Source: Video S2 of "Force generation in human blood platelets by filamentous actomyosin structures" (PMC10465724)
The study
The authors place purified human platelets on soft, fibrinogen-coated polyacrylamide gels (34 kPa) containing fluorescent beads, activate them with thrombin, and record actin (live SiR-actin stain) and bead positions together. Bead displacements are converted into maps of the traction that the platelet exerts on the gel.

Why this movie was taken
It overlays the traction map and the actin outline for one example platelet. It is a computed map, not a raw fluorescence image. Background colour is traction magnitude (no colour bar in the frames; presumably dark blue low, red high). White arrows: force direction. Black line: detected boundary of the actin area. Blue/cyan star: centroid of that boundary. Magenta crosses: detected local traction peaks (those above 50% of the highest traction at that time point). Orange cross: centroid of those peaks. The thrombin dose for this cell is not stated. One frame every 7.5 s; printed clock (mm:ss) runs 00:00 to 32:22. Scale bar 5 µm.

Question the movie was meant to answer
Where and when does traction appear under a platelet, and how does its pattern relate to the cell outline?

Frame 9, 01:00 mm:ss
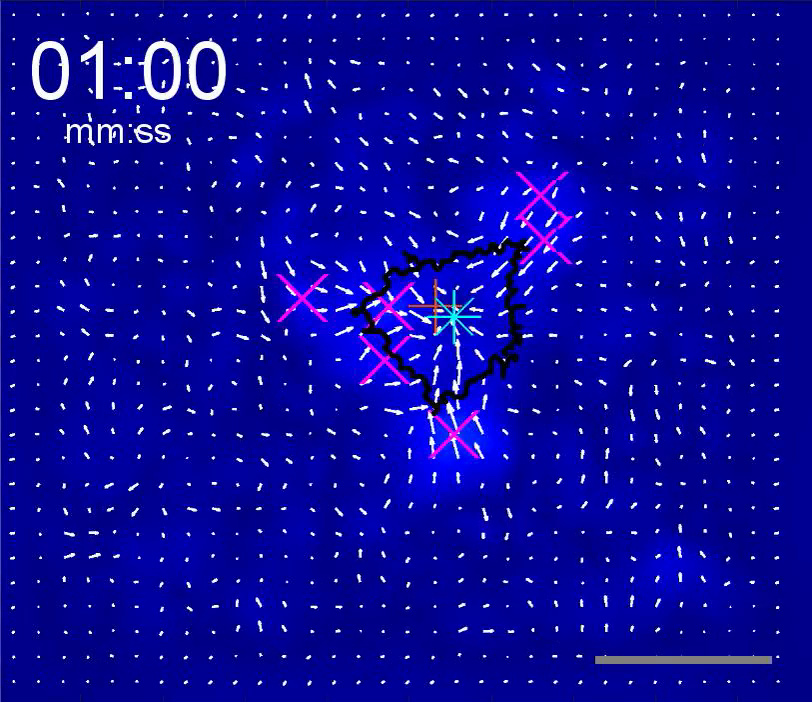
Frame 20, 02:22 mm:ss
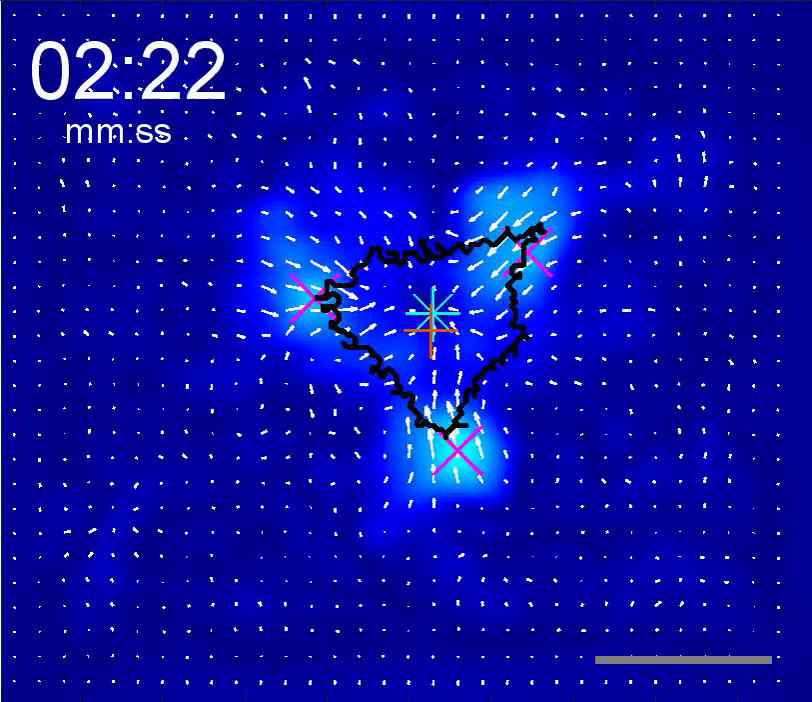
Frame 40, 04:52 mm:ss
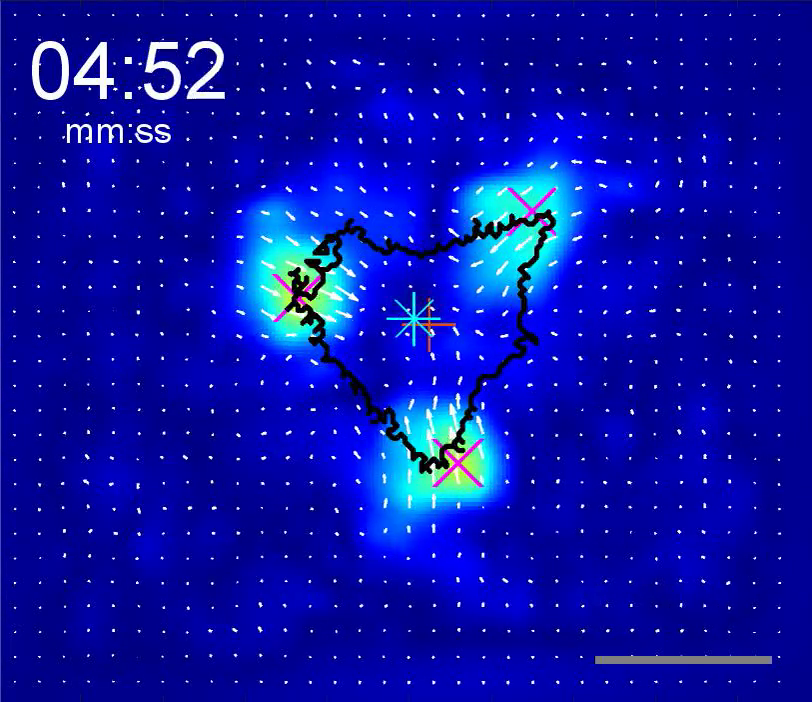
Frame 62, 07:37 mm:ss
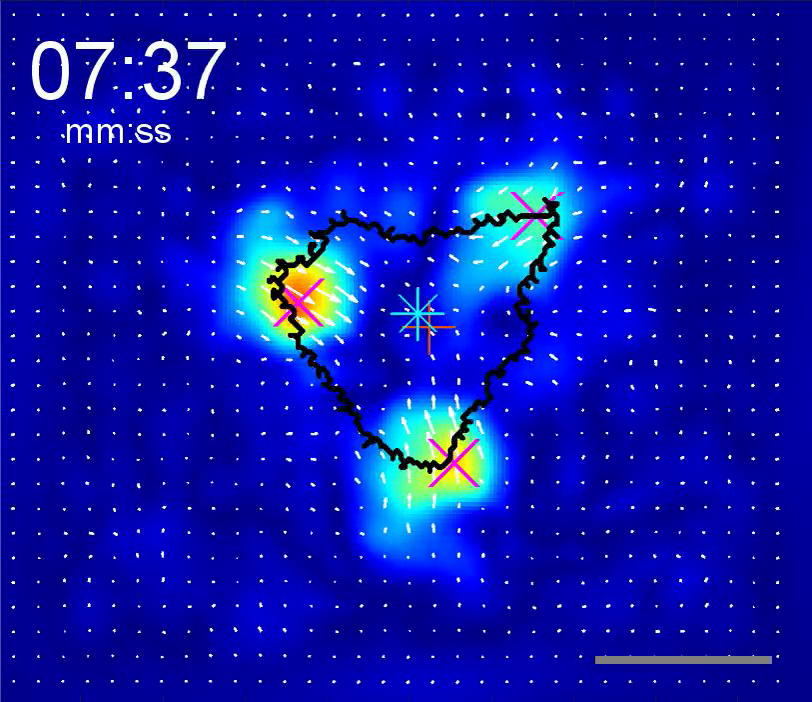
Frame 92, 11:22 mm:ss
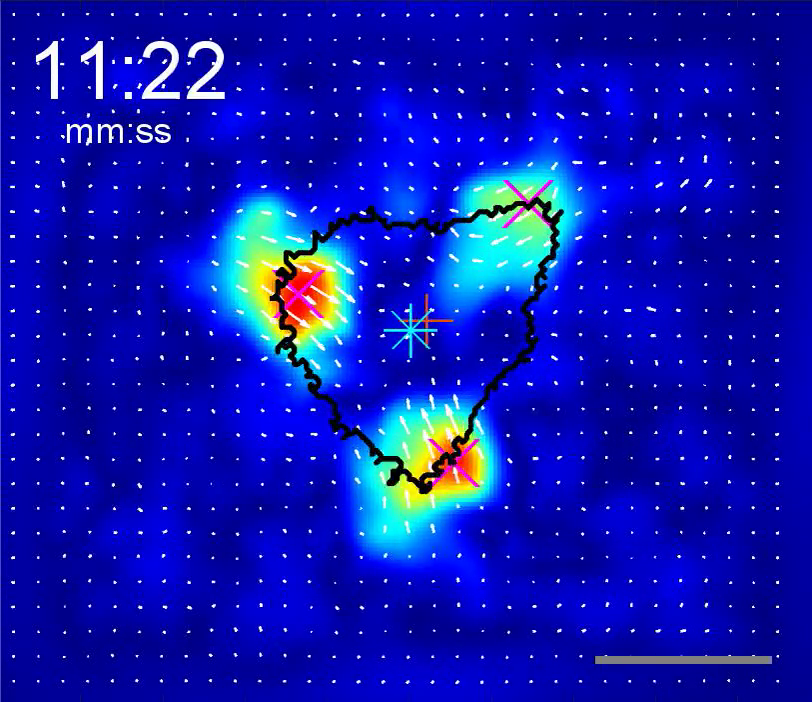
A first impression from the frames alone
The platelet's strongest anchor is placed in the first minute, more than 1 µm ahead of the outlined actin, and never moves. Seen: at 01:00 a traction peak lies well outside the left actin edge, almost where the left peak still sits at 32:22. Over the next minutes the actin corner advances to it and then slightly past it, while the peak stays put and becomes the strongest site. Known: platelets extend filopodia on fibrinogen, and αIIbβ3 links ligand to actin through talin. Inference: an early adhesion on a thin, actin-poor protrusion may fix the cell's later force geometry, with actin arriving afterwards as reinforcement. That order, load first and dense actin second, differs from a spreading front that builds adhesions behind it. The other two sites are also set early but shift somewhat more.

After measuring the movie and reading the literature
Early platelet pulling beyond a thresholded actin outline
In this one platelet, computed force peaks appear within about a minute slightly outside the drawn actin outline and stay close to where lasting grips form, but the outline hides faint actin, and raw bead motion places the early left-hand pull at the outline edge rather than at the later grip.

A platelet landing on fibrinogen first extends thin protrusions and then fills the gaps between them. The question was whether this cell's strongest, left-hand grip was set in the first minute beyond its actin and then stayed still.

Tests that are missing or went against the claim come first. There is no membrane or integrin image and no second cell, so cause and generality are untested. Raw bead motion, re-tracked independently, disagrees with the left-hand reading: at 01:00-01:15 displacement peaks at the outline edge (118 nm), with 53 nm at the later grip; the distal site takes over by about 02:07-02:30. At the bottom, edge and site are not distinguishable. At the upper right the site leads by about two noise units, in frames 7-8 only. A lead in raw beads is thus suggested at one of three corners.

The mark itself is real in the authors' map. At 01:00 a peak lies 1.47 µm outside the left outline by the movie's bar, probably 1.2 µm because the bars disagree, and it recurs in most following frames. It later shifts about 0.5 µm. It is absent at 00:52, and inner left peaks coexist with it for several frames.

Timing needed checking. The bead movie starts about 30 frames before the traction map. Slow drift shared with the actin movie, and displacement at the upper-right corner, give this offset; the bottom and summed curves give other values, and fast jitter is weak. Actin and traction are therefore aligned to within a few frames by inference. The left result holds at offsets of 28, 30 and 32 frames.

'Load first, actin second' is not supported. The black line is a threshold at roughly a tenth of peak brightness. In raw actin, dim lobes extend beyond it, and faint excess reaches the left site at 00:52-01:07, when the first mark appears. Some may be blur. The bottom, with weak actin, leaves an actin-poor contact possible but unproven.

Simulated forces confined to the outline moved peaks little without noise; with noise, up to 15% of runs shifted the left peak beyond 0.9 µm. Computation error in the first minute is therefore not excluded.

The source paper already reports the general point: across 104 platelets, hotspot positions settle faster than the actin shape. Early contacts that match the first filopodia are known from interference imaging (18 of 20 platelets). What is left is a possible inner-to-outer hand-over at one corner of one cell. Interest is low until original bead data from many cells are examined.

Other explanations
A. Load precedes actin on an actin-poor protrusion (about 10%). For: authors' map puts left and bottom peaks outside the outline at frames 9-15; bottom actin is weak. Against: left bead maximum is at the edge; faint actin is at the left site when the cross appears; SiR-actin binds slower than actin polymerises (authors), so dim signal does not mean little actin.

B. Traction computation misplaces the early left peak (about 17%). For: the mismatch with my re-tracking; tracking windows of 48 then 24 px (about 2.3 µm for the smaller at about 0.1 µm/px); several coexisting crosses; simulations with realistic windows plus 3 nm noise or with 8 nm noise gave shifts above 0.9 µm in 0-15% of runs, and some 95th percentiles above 1 µm. Against: without noise, forces confined to the outline shifted outward at most about 0.5 µm (left, 95th percentile); site displacement at frames 9-11 is 53 nm, above noise. The simulation is simplified, so the reader's refutation test is not decisive.

C. Clocks misaligned (about 3%). Video S3 starts about 30 frames before S2. Lag fits: upper right 30 (R2 0.993), left 24-30, bottom 20, summed 50: not unanimous. Slow drift shared by S1 and S3 gives 30-32 (r 0.64, 0.75), but fast jitter is weak (y: -32, r 0.27; x: no agreement). Outline-to-actin frame matching was too loose to decide. S1 and S2 therefore agree to a few frames, inferred.

D. Repeated frames: none. Bead drift: under 1 px.

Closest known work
Nearest opened: PMC10465724 (source): same cell; hotspots settle before actin shape in 104 cells; no per-site distances. PMC7281675 (opened, passages): local attachment regions at first contact matched the first filopodia in 18 of 20 platelets; spreading later; no traction. Left as new: only the per-site timing in this one cell, including the left bead maximum moving from edge to distal site.

Abstract only: PMC4167701 (fibroblast filopodial β3-integrin adhesions mature when the lamellipodium advances nearby); PMC5668372 (platelet filopodia pull fibrin); PMC8449362 (receptors and actin in platelet protrusions).

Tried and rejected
Bead tracking by equal frame number showed nothing early because Video S3 starts about 30 frames earlier; replaced by a check. Outline fitting could not fix the scale (optima about 0.89 and 1.04); identical fields were assumed. Undirected actin intensity at the left site was halo-dominated. High-noise simulations were uninformative. My first draft claimed a clear 1 µm lead at the bottom and upper right; edge-versus-site values in a check do not resolve it at the bottom and give about 2 noise units at upper right for frames 7-8 only, so it is withdrawn.

